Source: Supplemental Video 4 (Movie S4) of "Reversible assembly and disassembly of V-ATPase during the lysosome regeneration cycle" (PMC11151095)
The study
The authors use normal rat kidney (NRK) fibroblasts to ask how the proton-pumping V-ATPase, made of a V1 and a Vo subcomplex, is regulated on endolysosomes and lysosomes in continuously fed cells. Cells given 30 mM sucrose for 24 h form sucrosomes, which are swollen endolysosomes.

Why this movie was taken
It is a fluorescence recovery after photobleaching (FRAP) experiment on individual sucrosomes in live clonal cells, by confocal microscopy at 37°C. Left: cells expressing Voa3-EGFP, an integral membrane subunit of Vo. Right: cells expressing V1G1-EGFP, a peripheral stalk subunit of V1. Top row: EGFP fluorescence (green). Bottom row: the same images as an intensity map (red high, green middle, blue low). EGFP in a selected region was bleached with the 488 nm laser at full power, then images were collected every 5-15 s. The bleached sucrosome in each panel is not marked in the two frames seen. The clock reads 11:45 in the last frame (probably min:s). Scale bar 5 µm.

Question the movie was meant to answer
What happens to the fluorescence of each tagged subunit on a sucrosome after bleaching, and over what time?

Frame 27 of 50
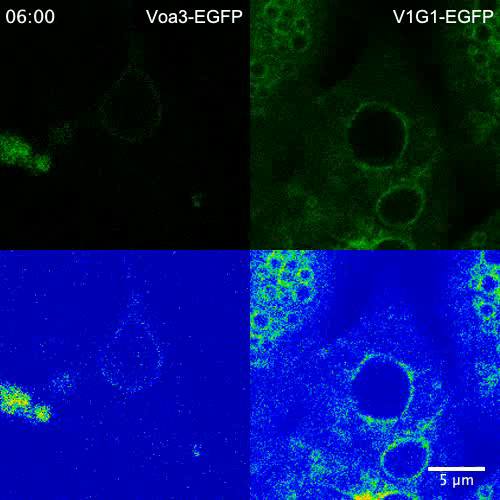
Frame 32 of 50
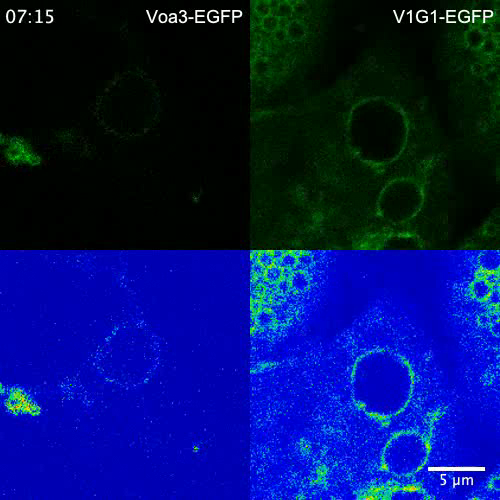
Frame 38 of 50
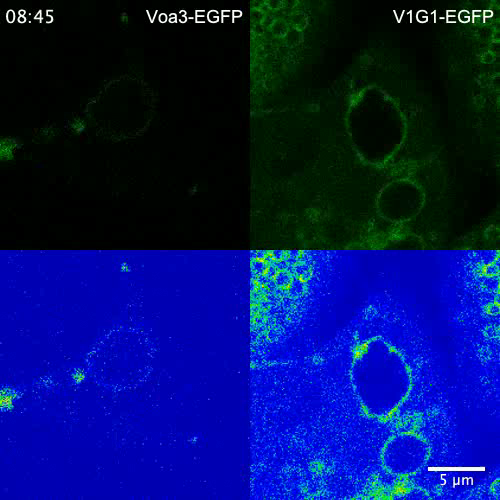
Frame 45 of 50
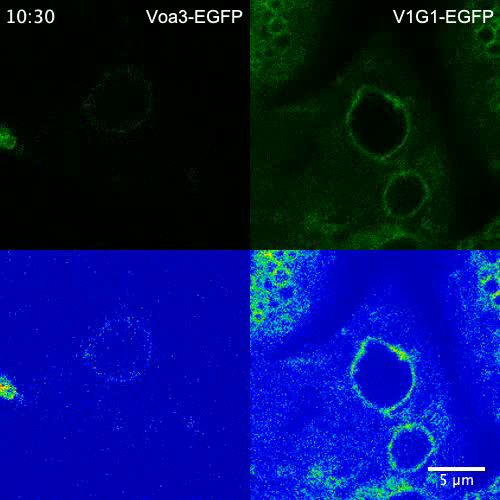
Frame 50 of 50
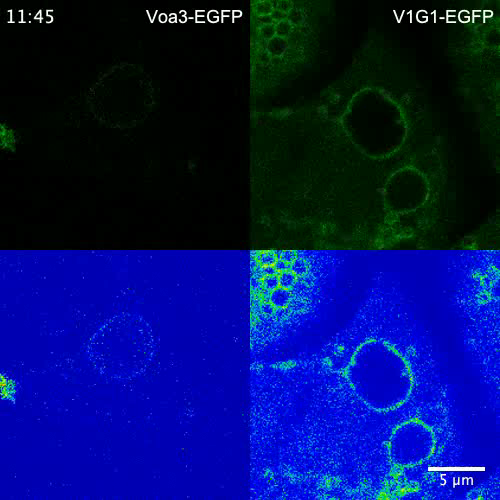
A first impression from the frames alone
The same line is reused and ends at a sucrosome corner. A strand lies along a similar line at 7:00, 8:45 and 10:15 and is clearest from 11:00 to 11:45. At 11:00-11:15 its end meets the sucrosome, which is drawn to a corner there. This could be a tubule pulled from the sucrosome along a microtubule, a step toward lysosome reformation, or separate organelles queued on a track and pulling on it. A continuous tubule would offer V1G1 on unbleached membrane a second route in, although the Voa3 result argues against much membrane mixing.

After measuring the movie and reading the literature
Sucrosome briefly pointed where a strand touches
In one cell, near the end of the movie, a swollen lysosome-like compartment comes to a point where a thin proton-pump-labelled link briefly joins it to a line used by small organelles; this may be the membrane tubulation already known for these compartments.

What could not be tested comes first. To call this a tubule pulled along a microtubule needs depth imaging, a tubulin marker, bleaching of the strand and drug or depletion tests. None exists here, so cause and mechanism are open. The one available test, whether the corner is specific to the strand, came out mixed.

Sucrosomes are endolysosomes swollen with sugar the cell cannot digest. Given invertase, they shed thin tubules that become new lysosomes. This movie was made without invertase, to see whether two proton-pump subunits return after bleaching. The first reader saw a V1G1-positive strand that reuses one line and ends at a corner of the sucrosome.

The line is real: from about frame 28 its ridge mostly stays within a 0.6 um band. It is not one standing tubule. It fades and returns, carries bodies about 1 um across, and is mostly broader than the rim. At three of the times listed it does not reach the sucrosome.

Contact is seen once, in frames 46-48, through a narrow link offset about 0.6 um from the strand. It appears in both display panels. The rim there holds a turn of 45 degrees or more for frames 46-50, the sharpest sustained corner in the movie; the next best elsewhere is 37. Against this, 7 of 12 single-frame corners of 45 degrees or more lie elsewhere, in frames 4-29. The same pole was pointed in frames 16, 23 and 43 without a visible link and stayed pointed as the link weakened. Outside frames 46-50 corner and link do not correlate significantly. The association is a single episode on a single sucrosome.

The likeliest reading is a brief tubule joining the sucrosome to a corridor of organelles; a tether, docking organelle or overlap remain possible. Movie S1 and Fig. 2 show V1G1 tubules leaving sucrosomes after invertase, and a Voa3 strand meets a pointed pole in the other cell.

A second supply of V1G1 is not supported: the rim had recovered before contact and did not brighten with it. The authors report Voa3 return only after fusion.

The paper's FRAP figures stop at 300 s or 6 min in the plots, with one image at 600 s, so they do not show this event. Bright et al. 2016, opened, already saw tubules leave endolysosomes without invertase, often retracting. What is left as new is small: one brief link on one V1G1 sucrosome not given invertase.

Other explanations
1. Separate organelles on a track, one docking on or tethered to the rim (25% for the link; favoured for the distal strand). For: about 1 um bodies on the line, broad strand, separate bodies near the pole in frames 49-50; the paper reports filamentous tethers between sucrosomes. Against: narrow link touching the rim in 3 consecutive frames.
2. Chance overlap, other depth, blur or compression (20%). For: strong block compression, one plane. Against: link also in the bottom panel.
3. The corner is ordinary shape fluctuation unrelated to the link. For: 7 sharp corners elsewhere in frames 4-29; 40 degrees or more at this pole without a link in 3 frames; no significant correlation outside frames 46-50. Against: no other pole stays so pointed for five frames; 1 of 46 time shifts matches the correlation. Not excluded.
4. Unbleached membrane feeding recovery. Against: V1G1 had recovered before contact and did not rise with it; the Voa3 rim stays about 10-13 against 71-84 before bleach at sampled points; the authors report no Voa3 recovery unless fusion occurs. The Voa3 strand is no brighter than the bleached rim, so it is a weak test.

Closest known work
Nearest: PMC11151095 (source; opened, Movie S1 and Fig. 2 viewed): same cells, tag and organelle, tubules from pointed sucrosome poles; differs in that invertase was given.
PMC5026700 (Bright 2016; opened): tubules often emerge from endolysosomes after fusion, without invertase, often retracting, some breaking off; invertase causes extensive sucrosome tubulation. Differs: dextran/cathepsin label, no V1G1, no FRAP.
PMC10203878 (StARD9; opened): late endosome/lysosome tubules need microtubules and redirect along linear elements. Differs: COS-7 cells, NPC1 label, no sucrosomes.
PMC8610251 (opened): lysosome fission may use vesiculation, tubulation or splitting. No sucrosomes.
PMC6697732 (abstract only): actin-driven autolysosome tubulation.
Left as new: at most one brief link on one V1G1 sucrosome not given invertase.

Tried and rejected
First rim trace locked on the wrong ring before frame 30; re-traced backwards. Curvature threshold and annular ridge map too noisy. Compression-edge origin tested with the bottom panel and not upheld, though one earlier frame there reached 51. Rim rise at contact looked for and not found. Corner-link correlation tested: present only because of frames 46-50. Distal strand brightness against corner, frames 28-50: Spearman 0.47, p = 0.02, but frames in a series are not independent, so not used as proof. My first draft compared corners only in frames 31-50; the whole-movie count weakens it and is now given.

